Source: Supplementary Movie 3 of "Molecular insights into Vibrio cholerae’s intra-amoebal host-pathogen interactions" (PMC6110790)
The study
The authors infect the free-living amoeba Acanthamoeba castellanii with Vibrio cholerae, the cholera bacterium, which can occupy the amoeba's contractile vacuole (its osmoregulatory organelle). They use defined bacterial mutants to test which bacterial factors matter for life inside the amoeba.

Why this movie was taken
It belongs to a set of live recordings of vacuoles occupied by wild-type, ΔflaA or ΔpomB bacteria. Here the bacteria are ΔflaA: they lack the gene for the major flagellin subunit. They are GFP-tagged (green). Confocal microscopy with short frame intervals and/or reduced scanning speed, live. Panels: top left, green channel; top right, transmitted light; bottom left, merge of both; bottom right, empty. The printed clock runs from 0.0 to 18.8 s over 10 frames, about 2 s apart. Scale bar 5 µm. Time after infection is not stated for this movie.

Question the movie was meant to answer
How do ΔflaA bacteria inside the contractile vacuole behave over about 19 s: do their positions or arrangement change, and if so, how?

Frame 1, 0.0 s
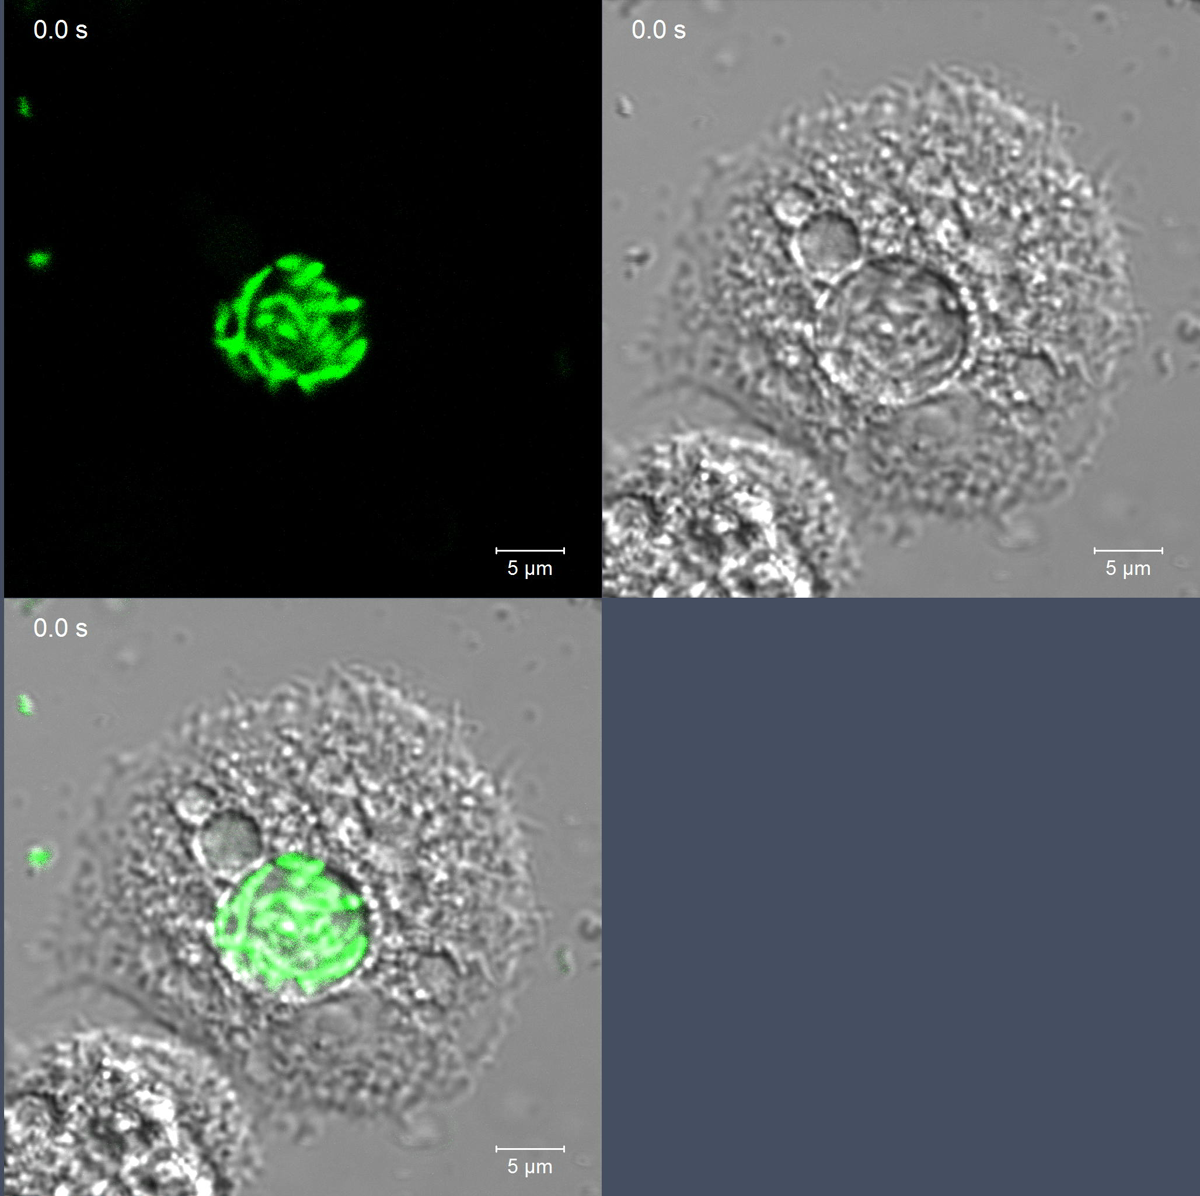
An Acanthamoeba castellanii trophozoite is hosting a dense population of Vibrio cholerae in a vacuole about 11 µm across, identified by the study as its contractile vacuole. This organelle normally gathers excess water from the cytoplasm and periodically fuses with the plasma membrane to expel it, protecting the cell from osmotic swelling. V. cholerae normally swims with a single polar flagellum turned by a sodium-driven motor that includes PomB. Without FlaA, the major flagellin subunit, these bacteria are known not to build a working flagellum, so any movement should come from Brownian jostling, fluid flow or the host. The movie tests whether that leaves them fixed in place or still able to shift and rearrange.

At the start the vacuole is rounded, sharply bounded and heavily occupied. GFP-labelled rods lie along much of its inner margin, and others fill the interior at mixed angles, with dark gaps between them. The longer curved profiles are probably cells lying end to end, though elongated cells are possible. The adjoining smaller vacuole holds no resolvable bacteria, and a few remain outside the host. The amoeba looks intact, with granular cytoplasm and fine surface projections, probably acanthopodia. One frame cannot show whether the bacteria are moving.

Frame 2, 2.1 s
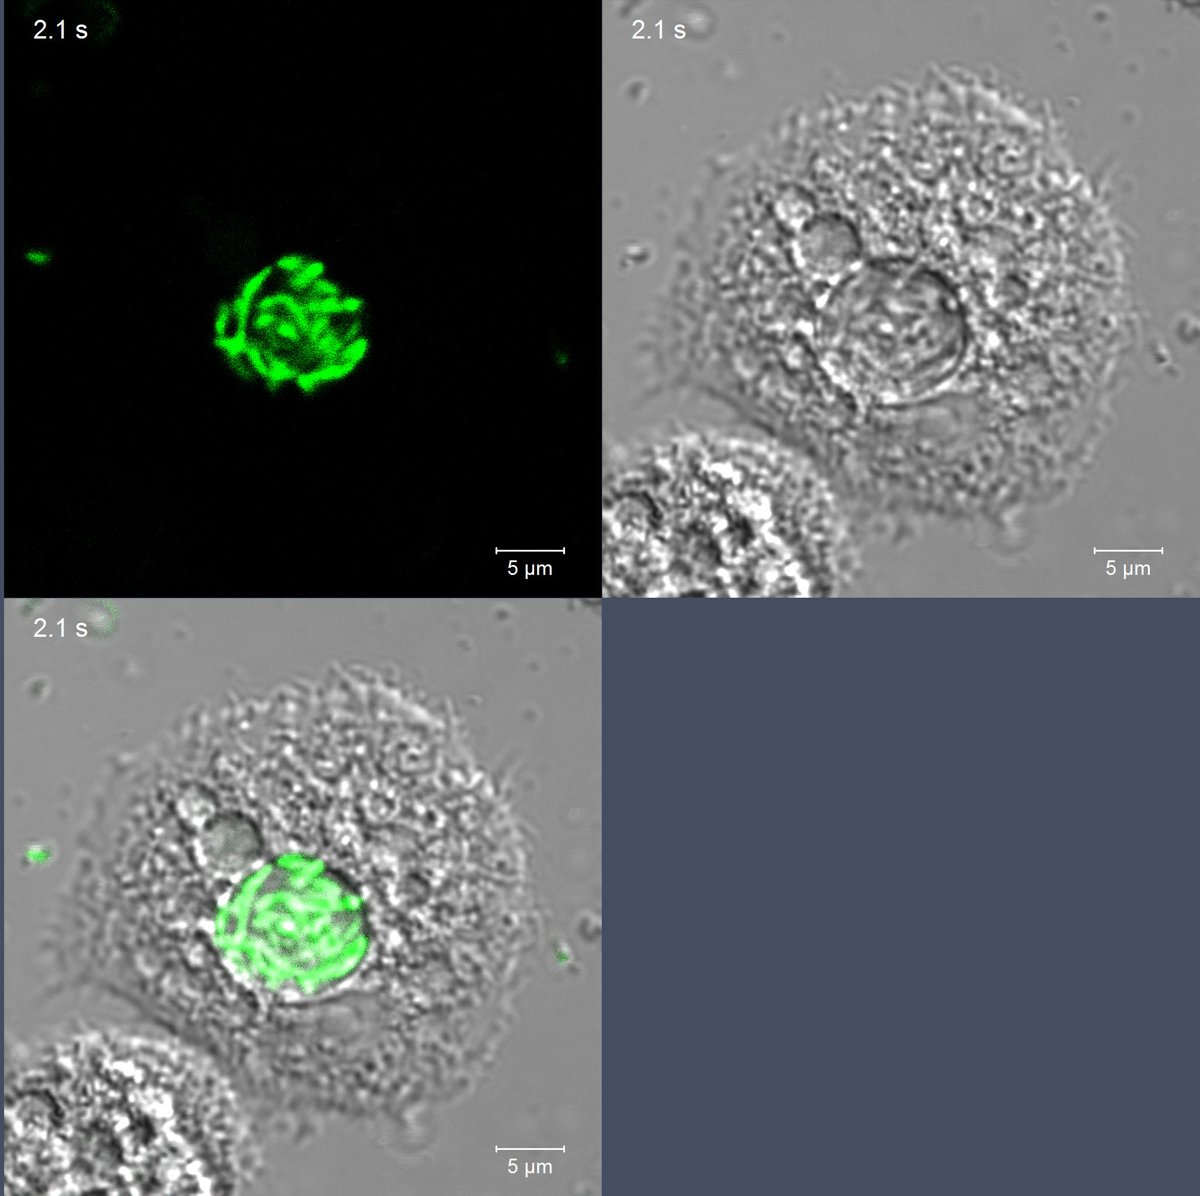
The ΔflaA bacteria hold their arrangement almost rod for rod over these 2 s. The same cells line the vacuole margin, the interior rods keep their angles, and the dark gaps between them persist. This is less movement than lost propulsion alone would explain, since a free, non-flagellated rod in water typically diffuses about a micrometre and turns noticeably in this time. One bacterium outside the host does just that: it has drifted about 1.5 µm, turned and dimmed as it leaves the focal plane, though currents could contribute. A second outside cell has shifted only about 0.3 µm and looks flatter, and a third has come partly into focus beyond the amoeba's opposite edge. The vacuolar bacteria are therefore probably restrained as well as non-swimming, by crowding, contact with the membrane or one another, or a viscous lumen.

The host is still active. Its cytoplasmic granules have rearranged, including the beaded row beside the vacuole, probably through cytoskeletal transport and streaming. The vacuole keeps its size and shape, with no sign of expulsion, so this cytoplasmic motion is not visibly stirring its contents.

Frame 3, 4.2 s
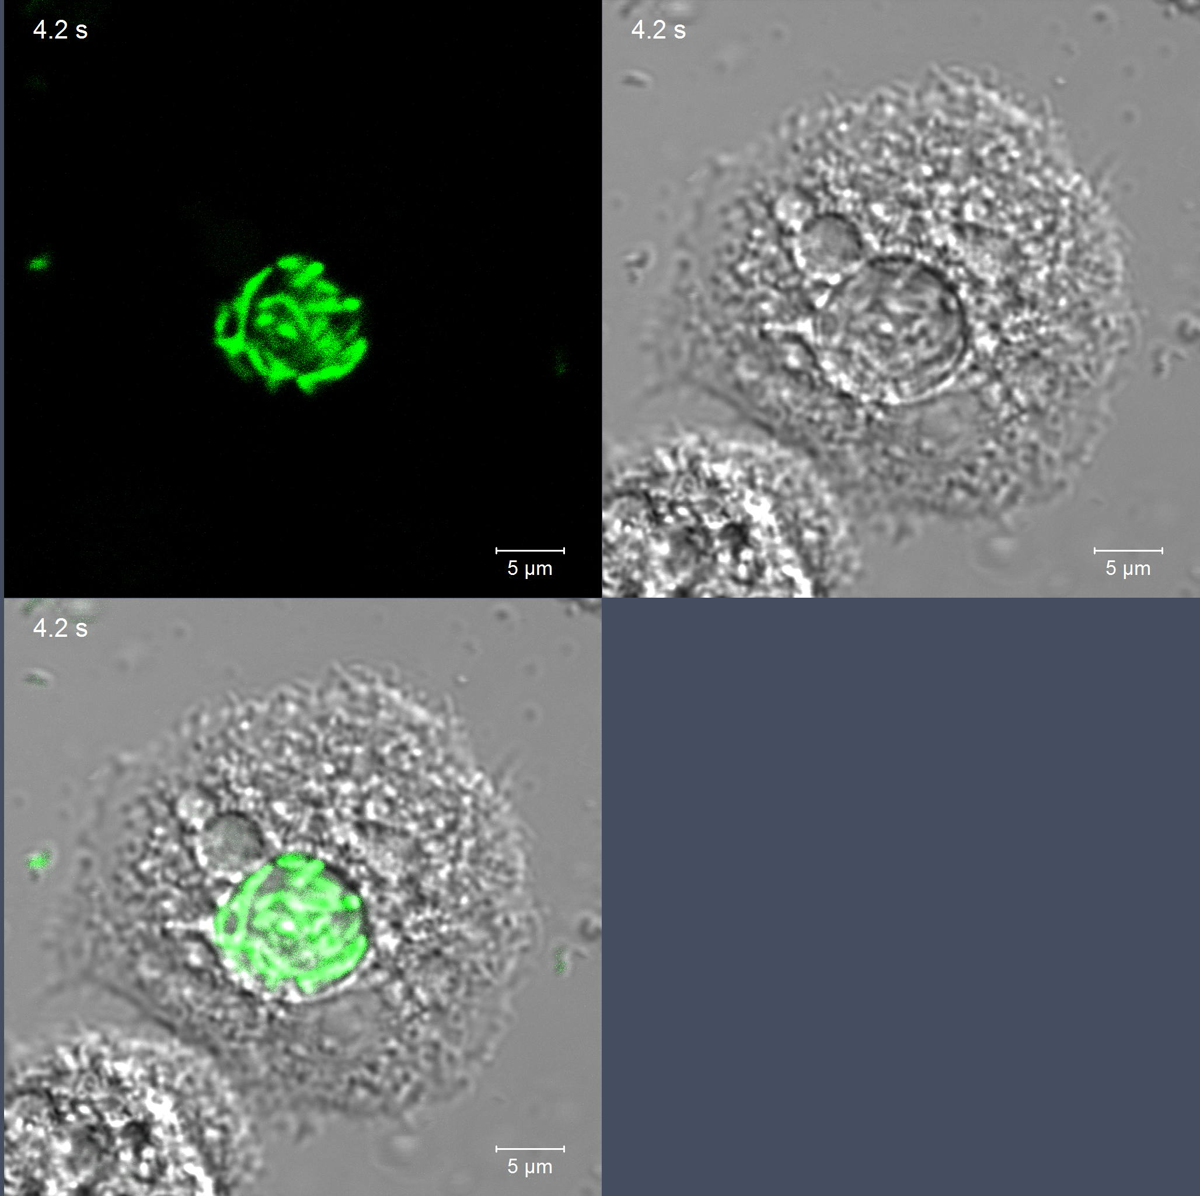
The ΔflaA bacteria remain locked in place, now for just over 4 s. The margin rods, the loop-like group at one edge and the angled interior rods keep their positions. Slight changes in the sharpness of a few interior cells could be small tilts or focus, but no rod visibly changes places. This strengthens the case for physical restraint, although it cannot separate crowding from adhesion or a viscous lumen.

The host cytoplasm, by contrast, has been extensively reshuffled: granules and small vesicles have changed pattern throughout the cell, probably through streaming and cytoskeletal transport. Just outside the vacuole, a streak about 3 µm long now points away from the membrane beside the loop-like group. It carries no GFP, so it gives no sign of a bacterium escaping; it is probably aligned granules or a stretched membrane compartment. The occupied vacuole neither shrinks nor fuses with its smaller neighbour, so its bacteria stay enclosed and undisturbed by the traffic outside.

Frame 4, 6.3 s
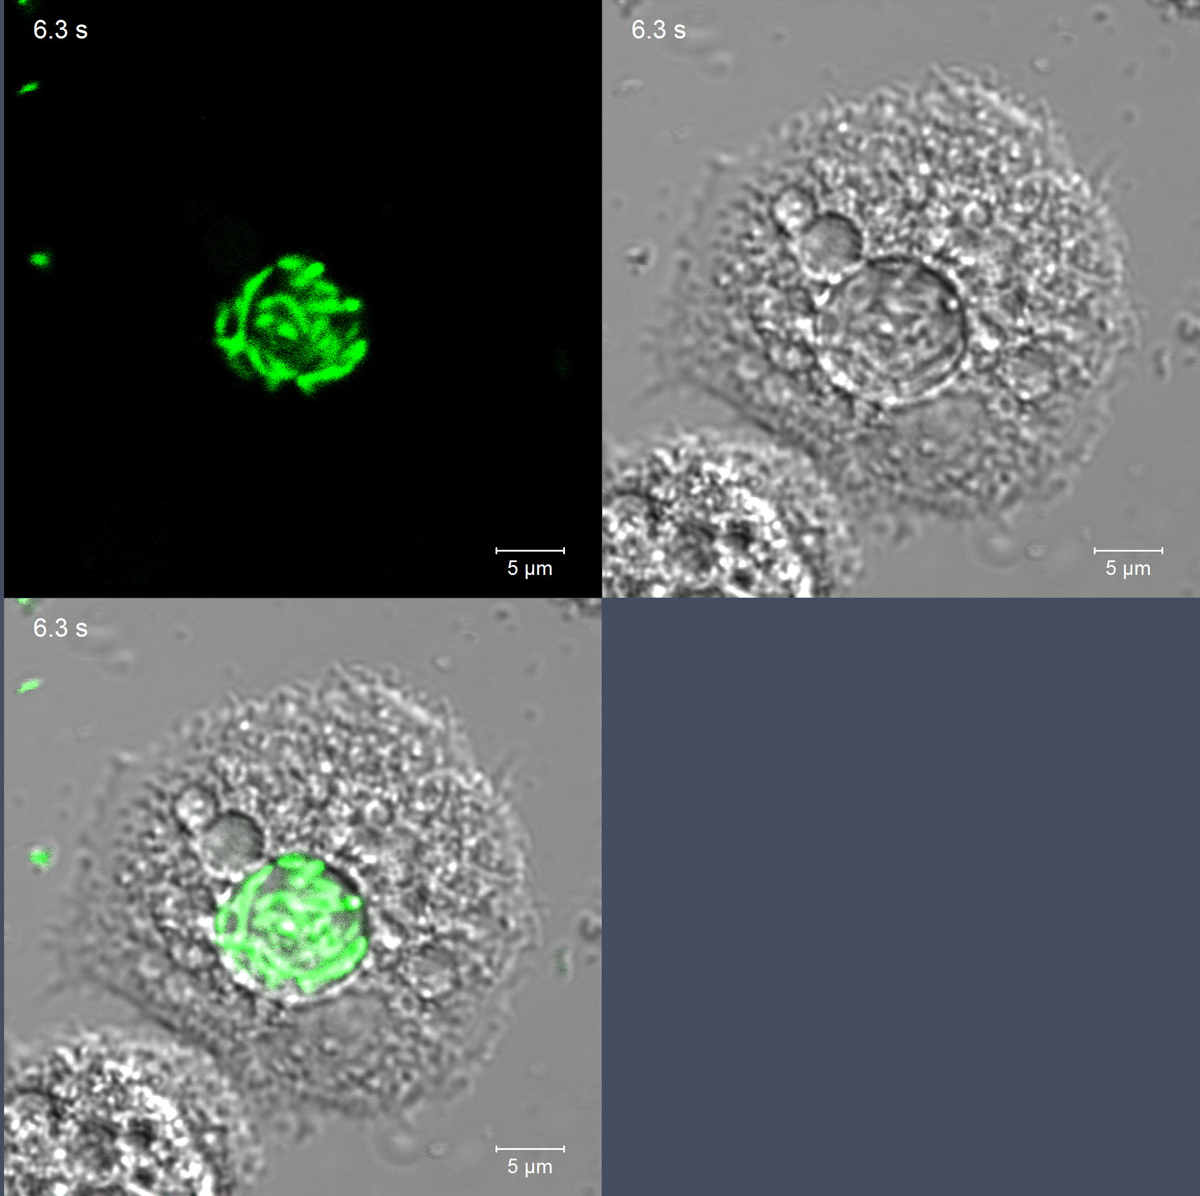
The ΔflaA bacteria stay fixed through a third interval, keeping their places along the vacuole margin and their angles in the interior for just over 6 s. Outside the host, a rod that was faint and blurred is now sharp and has shifted slightly, as expected if it drifted through the focal plane, while another has barely moved. The contrast still favours restraint inside the vacuole, although a few outside cells are a loose comparison.

The amoeba's cytoplasm keeps remodelling. The streak beside the loop-like group has gone and scattered granules occupy its place, so it was transient or left focus, with no bacterium following it. On the opposite side, a rounded compartment about 4 µm across again has a clear outline. It was outlined in the same place at 0.0 s and blurred in between, so it has probably moved out of focus and back rather than forming anew. It contains no resolvable GFP-labelled bacteria. The occupied vacuole holds its size and neither empties nor fuses.

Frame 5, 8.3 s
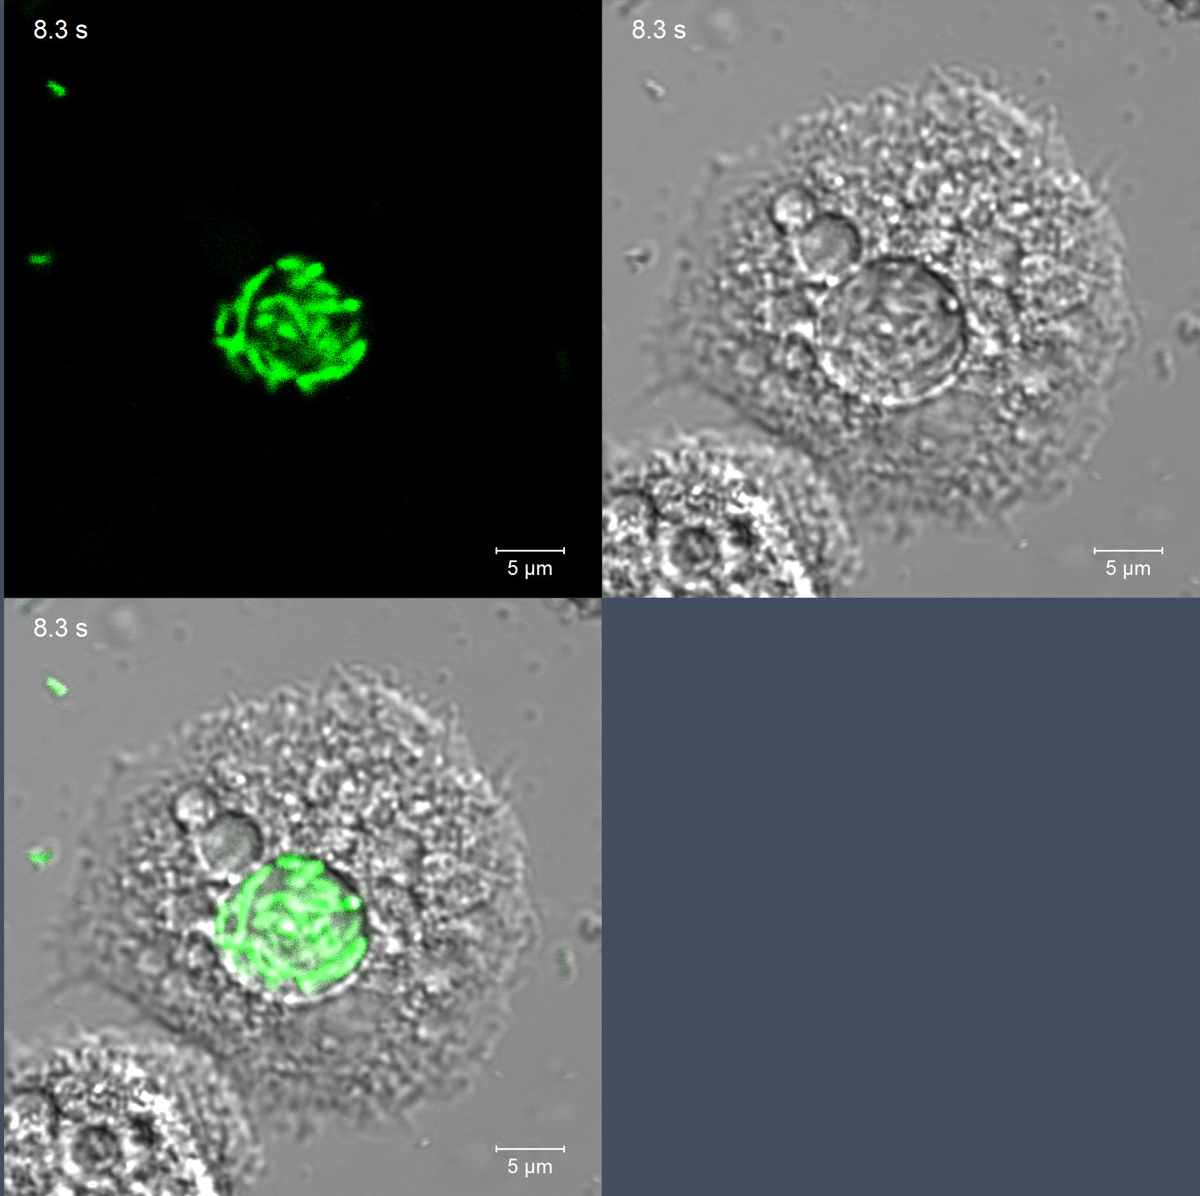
The ΔflaA bacteria in the vacuole remain locked in place for over 8 s: the margin rods, the loop-like group and most interior rods keep their positions and angles, with only slight changes in interior detail that could be focus or small tilts. Outside the host, what is probably the same rod has moved about 2 µm and turned to a new angle, while another looks flatter, as if it has tilted. A step of that size in 2 s is within reach of Brownian motion, though drift could add to it. Loss of the flagellum therefore need not leave a rod still, which strengthens the case that the vacuole restrains its bacteria.

The amoeba's organelles keep moving around this fixed cargo. The rounded compartment seen at 6.3 s is no longer distinct, other rounded profiles appear beside the vacuole, and a small vesicle is now outlined near the loop-like group, probably through streaming and focus changes. The vacuole still neither expels its contents nor fuses.

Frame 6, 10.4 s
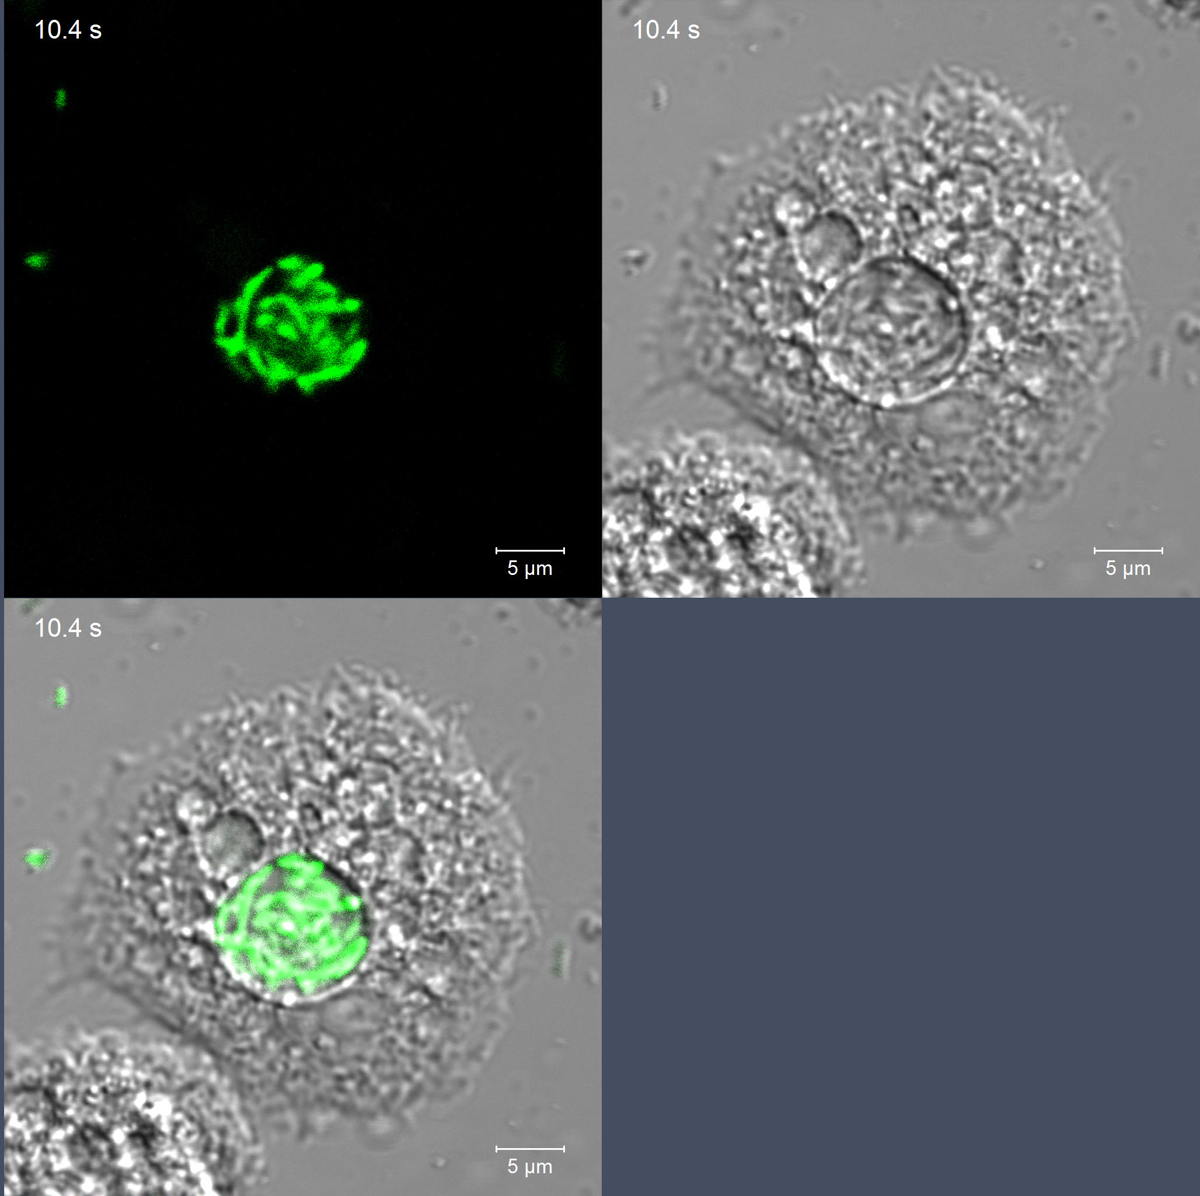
The ΔflaA bacteria in the vacuole have now neither moved nor turned visibly for over 10 s: margin rods, the loop-like group and resolvable interior rods keep their places and angles. The turning matters because outside the host, what is probably the same rod has shifted just under 1 µm and swung from oblique to nearly upright, while the other outside bacterium has barely moved. Those unequal movements fit Brownian tumbling better than one shared current, though local flow or partial attachment could differ between them. The vacuolar rods lack even this passive rotation, so they are probably held along their length by packing or adhesion, or slowed by a very viscous lumen.

The amoeba keeps moving its organelles. A small dark-rimmed vesicle and a cluster of rounded compartments are now distinct a few micrometres from the vacuole, brought there by streaming or into focus. A bright granule against the vacuole membrane looks rounder and sharper, but a bright spot lay there in earlier frames, so this need not be a new arrival. The bacteria nearest the granule do not shift, and the vacuole keeps its size.

